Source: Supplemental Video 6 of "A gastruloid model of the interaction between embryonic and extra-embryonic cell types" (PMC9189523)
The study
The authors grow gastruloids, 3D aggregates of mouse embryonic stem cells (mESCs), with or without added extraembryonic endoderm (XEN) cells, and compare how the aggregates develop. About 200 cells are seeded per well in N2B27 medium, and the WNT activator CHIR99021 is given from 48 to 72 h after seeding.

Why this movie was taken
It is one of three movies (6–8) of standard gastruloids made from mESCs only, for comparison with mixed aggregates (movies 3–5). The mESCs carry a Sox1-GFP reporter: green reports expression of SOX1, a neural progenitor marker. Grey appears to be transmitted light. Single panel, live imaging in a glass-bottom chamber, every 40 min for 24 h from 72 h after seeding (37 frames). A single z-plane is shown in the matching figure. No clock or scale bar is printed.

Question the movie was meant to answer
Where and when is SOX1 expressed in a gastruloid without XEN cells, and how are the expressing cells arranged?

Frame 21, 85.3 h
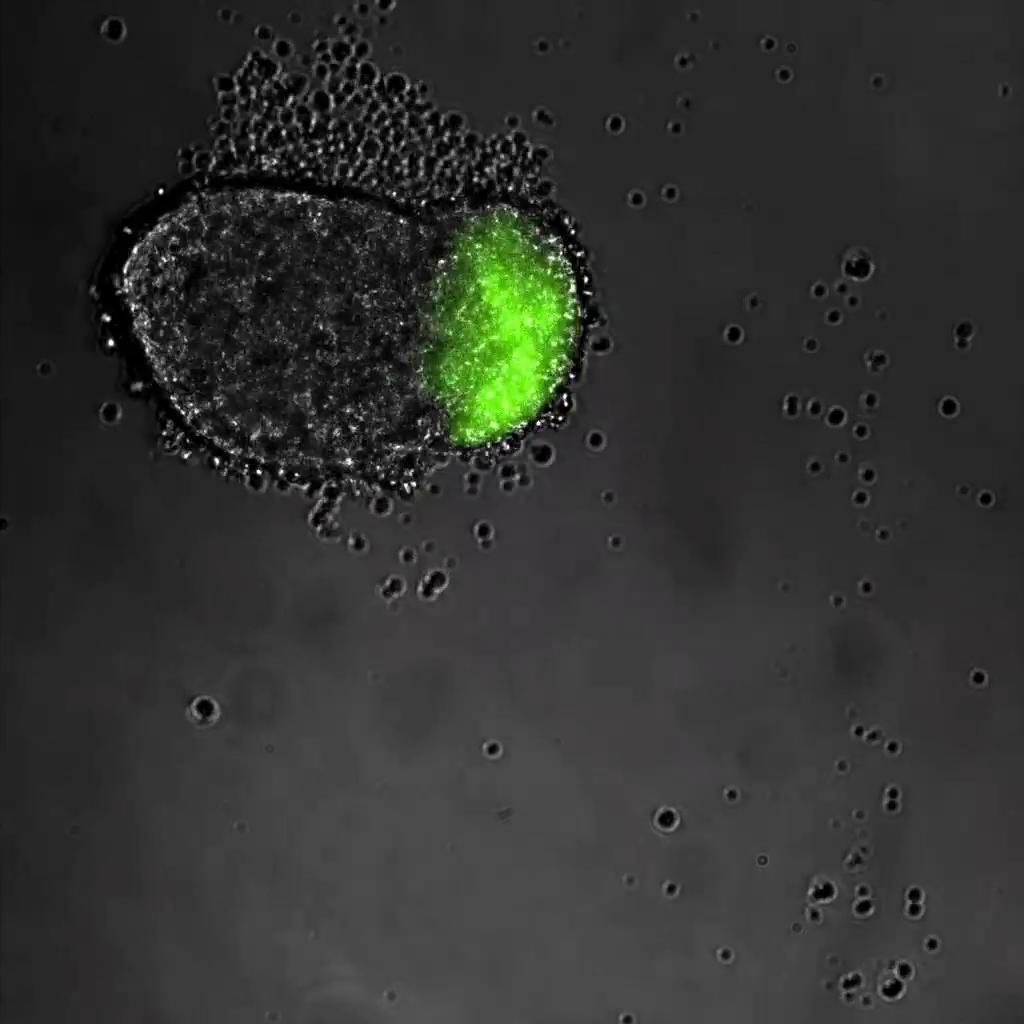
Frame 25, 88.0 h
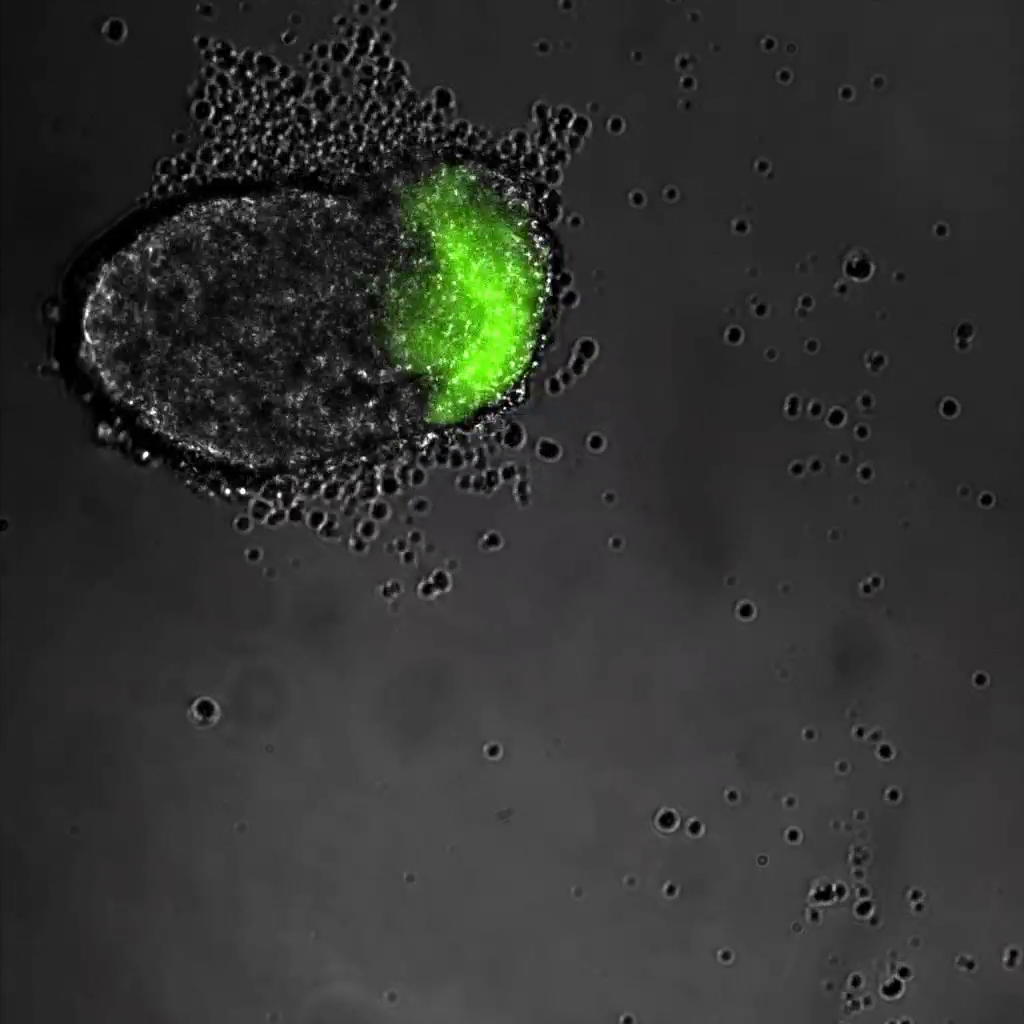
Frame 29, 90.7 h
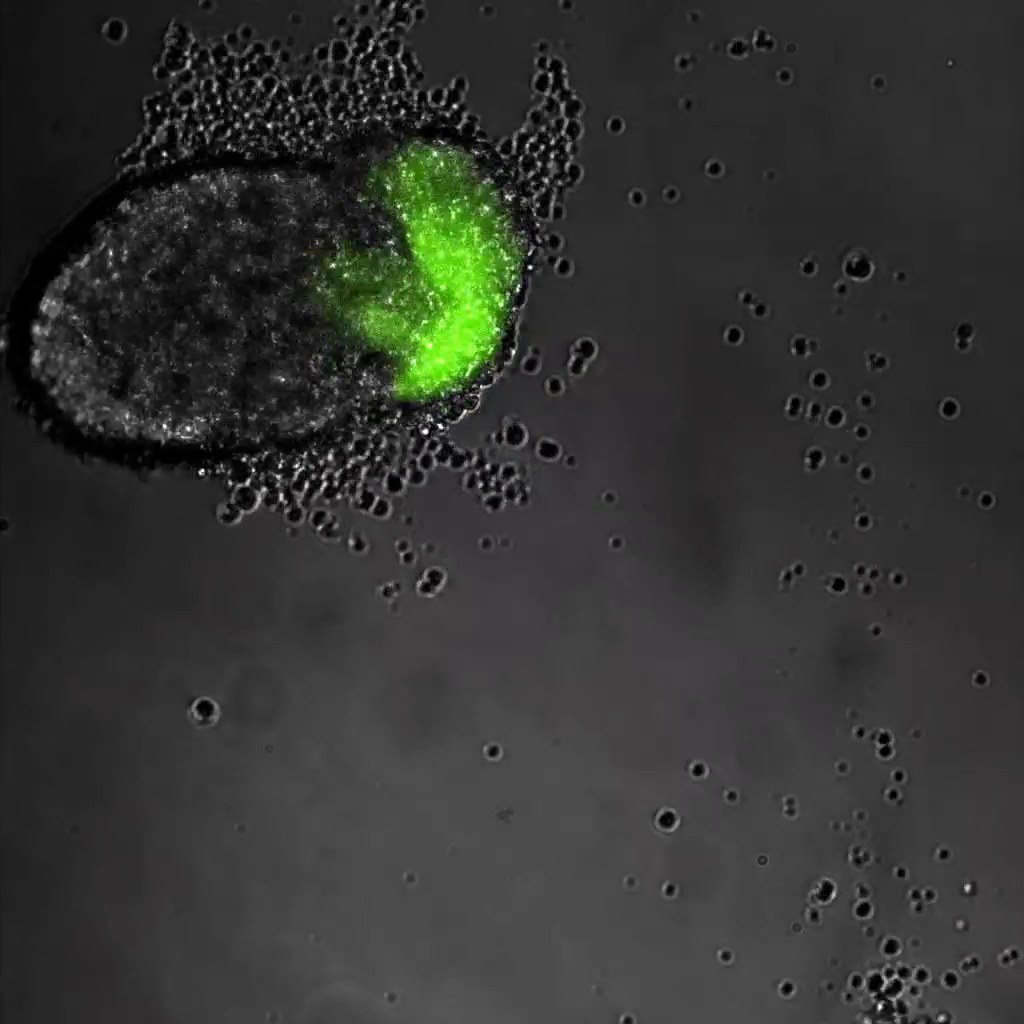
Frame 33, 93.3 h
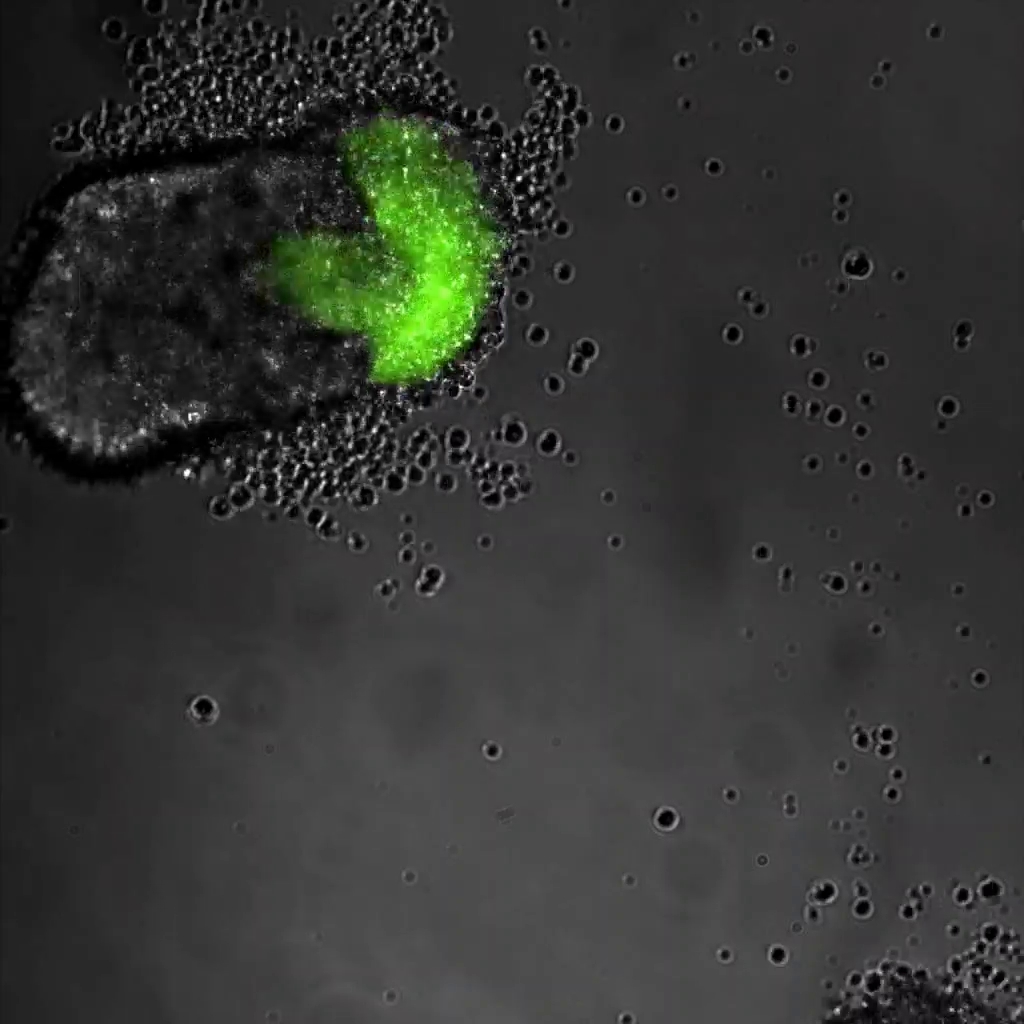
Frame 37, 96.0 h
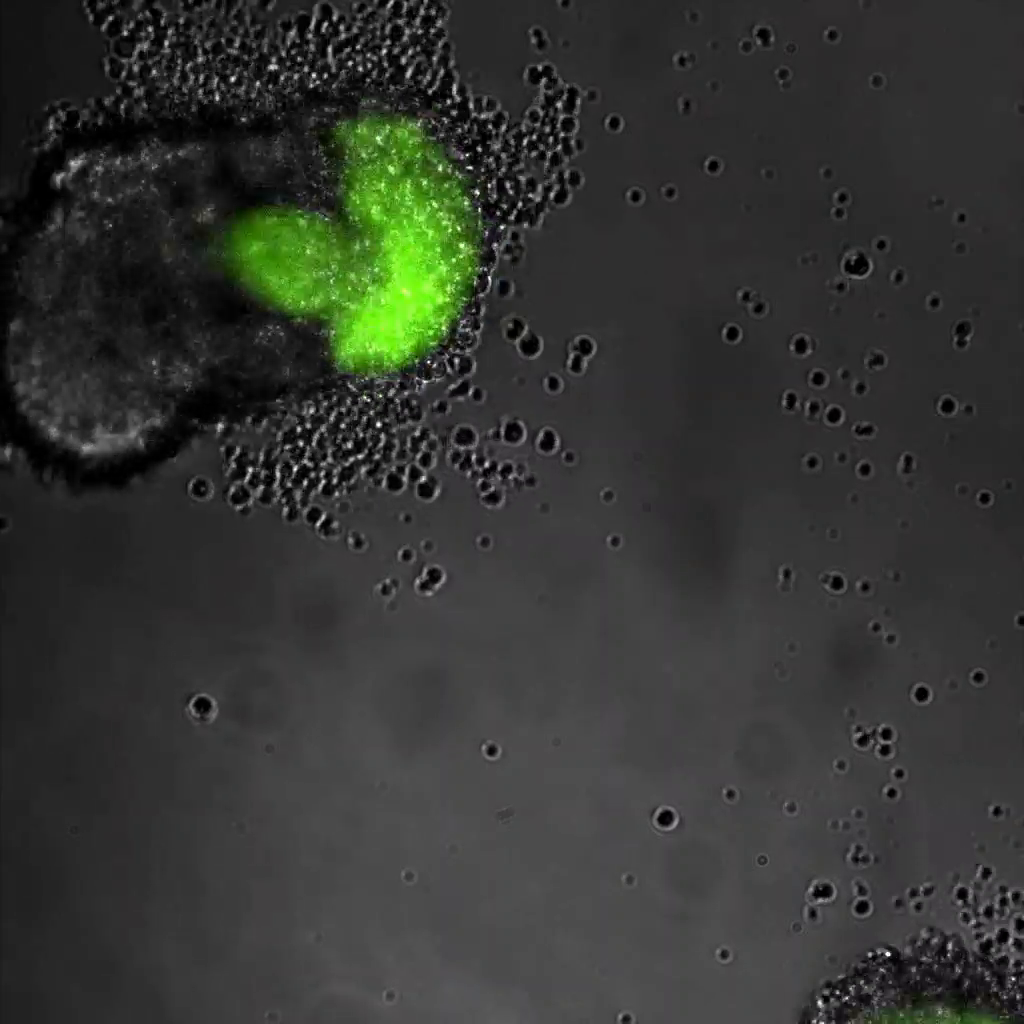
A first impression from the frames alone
The SOX1 cap gains an internal finger that becomes an oval mass brighter than its own neck. Seen: a dim inward bulge at 88.0 h lengthens into a tongue by 90.7 h. From about 92 h its far part brightens more than its base, and by 96.0 h it is a smooth oval joined to the outer arc by a dimmer neck, while the arc stays about level. Established: GFP is long-lived and a simple inducer gradient from the arc would fade with distance. Inference: a signal that rises again away from the arc fits a condensing progenitor group, inward folding of the SOX1 sheet, or local Sox1 activation. The background does not predict an internal SOX1 body in an mESC-only gastruloid. Caution: the mass is smooth and lacks the bright granules overlying the arc, so part of its signal may come from outside the focal plane.

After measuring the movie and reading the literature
A late second neural patch inside the gastruloid
In these embryo-like clumps of mouse stem cells a neural reporter first caps one end, and hours later a dimmer patch lights up deeper inside in 2 of the 3 XEN-free clumps filmed; in 1 of those 2 it began apart from the cap, which suggests, but does not prove, new expression and not an outgrowth.

What cannot be told first: this is one plane with no nuclear label, so whether cells moved inward or switched on in place was not directly tested. Granule tracking failed, and no z-stack or identity stain exists.

The movie follows a gastruloid, made only from mouse embryonic stem cells, whose green signal reports the neural progenitor gene Sox1. A bright cap is present at 72 h. The first reader saw a finger grow inward after 88 h and turn into an oval brighter than its neck.

The pixels bear this out. A region deep to the cap reads near zero until 86.7 h, 34 at 92 h and 114 at 96 h, while the cap core stays at about 180-194. From 92.7 h the profile has an inner maximum, 130 against 92 at the neck by 96 h, though region means put the oval only 10% above the neck, and only from 94.7 h. The neck does not fade; it is overtaken.

Focus counts against a simple reading. Transmitted-light contrast falls while the green rises here and in both other positive movies, and in movie 8 the signal dropped when the body swung. For real new signal: total green rises by about 60% from frame 20 to 37 and the oval's edge does not sharpen.

Sister movies favour a second domain. Of three gastruloids, two show one (6, 8) and one does not (7, whose cap leaves the field). In movie 8 it appears at 84.7 h well away from the cap, with almost no signal between for six hours, and merges only near the end. Of two aggregates with XEN cells, movie 4 shows an early patch and a later domain joined by a neck; movie 3 has no early cap. The finger-to-oval shape is seen once. So 'finger' is probably a false picture made when a new inner group touches the old cap. Of the reader's options, local Sox1 activation is favoured and folding has no support; inward movement or drift into view remain possible at about one in five each.

The paper prints the 96 h frame in Fig. 1e, oval included, but says only that the SOX1 cells 'remained unorganized'. Its sequencing finds abundant spinal cord-like cells. The nearest known paper reports one or two spinal cord clusters, occasionally central, in fixed gastruloids. What is left as new is the live order: cap first, inner domain about half a day later, in some aggregates. Z-stacks from 80 to 96 h with a nuclear label would test it.

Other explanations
(a) Cap cells moving or carried inward, about 20% as main cause. For: early tongue continuous with the cap. Against: inner maximum beyond the neck, no loss of cap flux, detached start in movie 8. Direct test failed: tissue correlations mostly 0.2-0.5 with scattered vectors, static debris at about zero shift. (b) A mass already expressing out of plane, rotating or drifting into view, or thinner tissue above it, about 20% as sole cause, likely as a contributor after 92 h. For: contrast loss in the same hours in 3 of 3 positive movies, smooth oval, pose effect in movie 8. Against: total green rises; edge does not sharpen; inner signal near zero before 87 h (weak, since display scaling may hide dim blur). (c) Infolding of an epithelial sheet, about 3%: no contour or lumen visible; the paper calls these cells unorganized.

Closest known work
Nearest, opened by passages: PMC13623378, spatial transcriptomics of gastruloids with one to two clusters of spinal cord precursors, occasionally in the centre. Same: more than one neural cluster, sometimes central. Left as new: order and timing in live aggregates, an early cap then an inner domain. PMC5702072 (opened by passages): Sox1::GFP gastruloids at 120 h, neural domain extending on one side, no anterior Sox1; fixed and later. PMC11607688 (opened by passages): Sox1 very low until 72 h, under 10% of cells; Sox2 highest in the anterior half at 72 h; not followed to a second domain. PMC4302915 (opened by passages): no Sox1 passage found. PMC13746981 and PMC12139830 (abstract openings only): neural bias varies between gastruloids.

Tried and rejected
Patch tracking of granules: failed in tissue, control matched. Low-threshold search for second domains next to the cap gave halo in movies 7 and 8 before 84 h; the total outside the cap in movie 8 clears its own earlier range (53-189k) only by frame 23 (349k), while the domain itself is detected from frame 20. Movie 7 stayed at 83-188k with no trend. The dim-domain measure in movie 4 mixes halo and domain, so its total is used; that total includes any neighbouring green. The printout for movie 6 in a check was cut and is not used. Movies 1, 2 and 5 not opened. Searches in checks found no live account of two Sox1 domains. A first draft gave an edge width of 24-45 px throughout and a neck of 74-78; the right values are stated above.

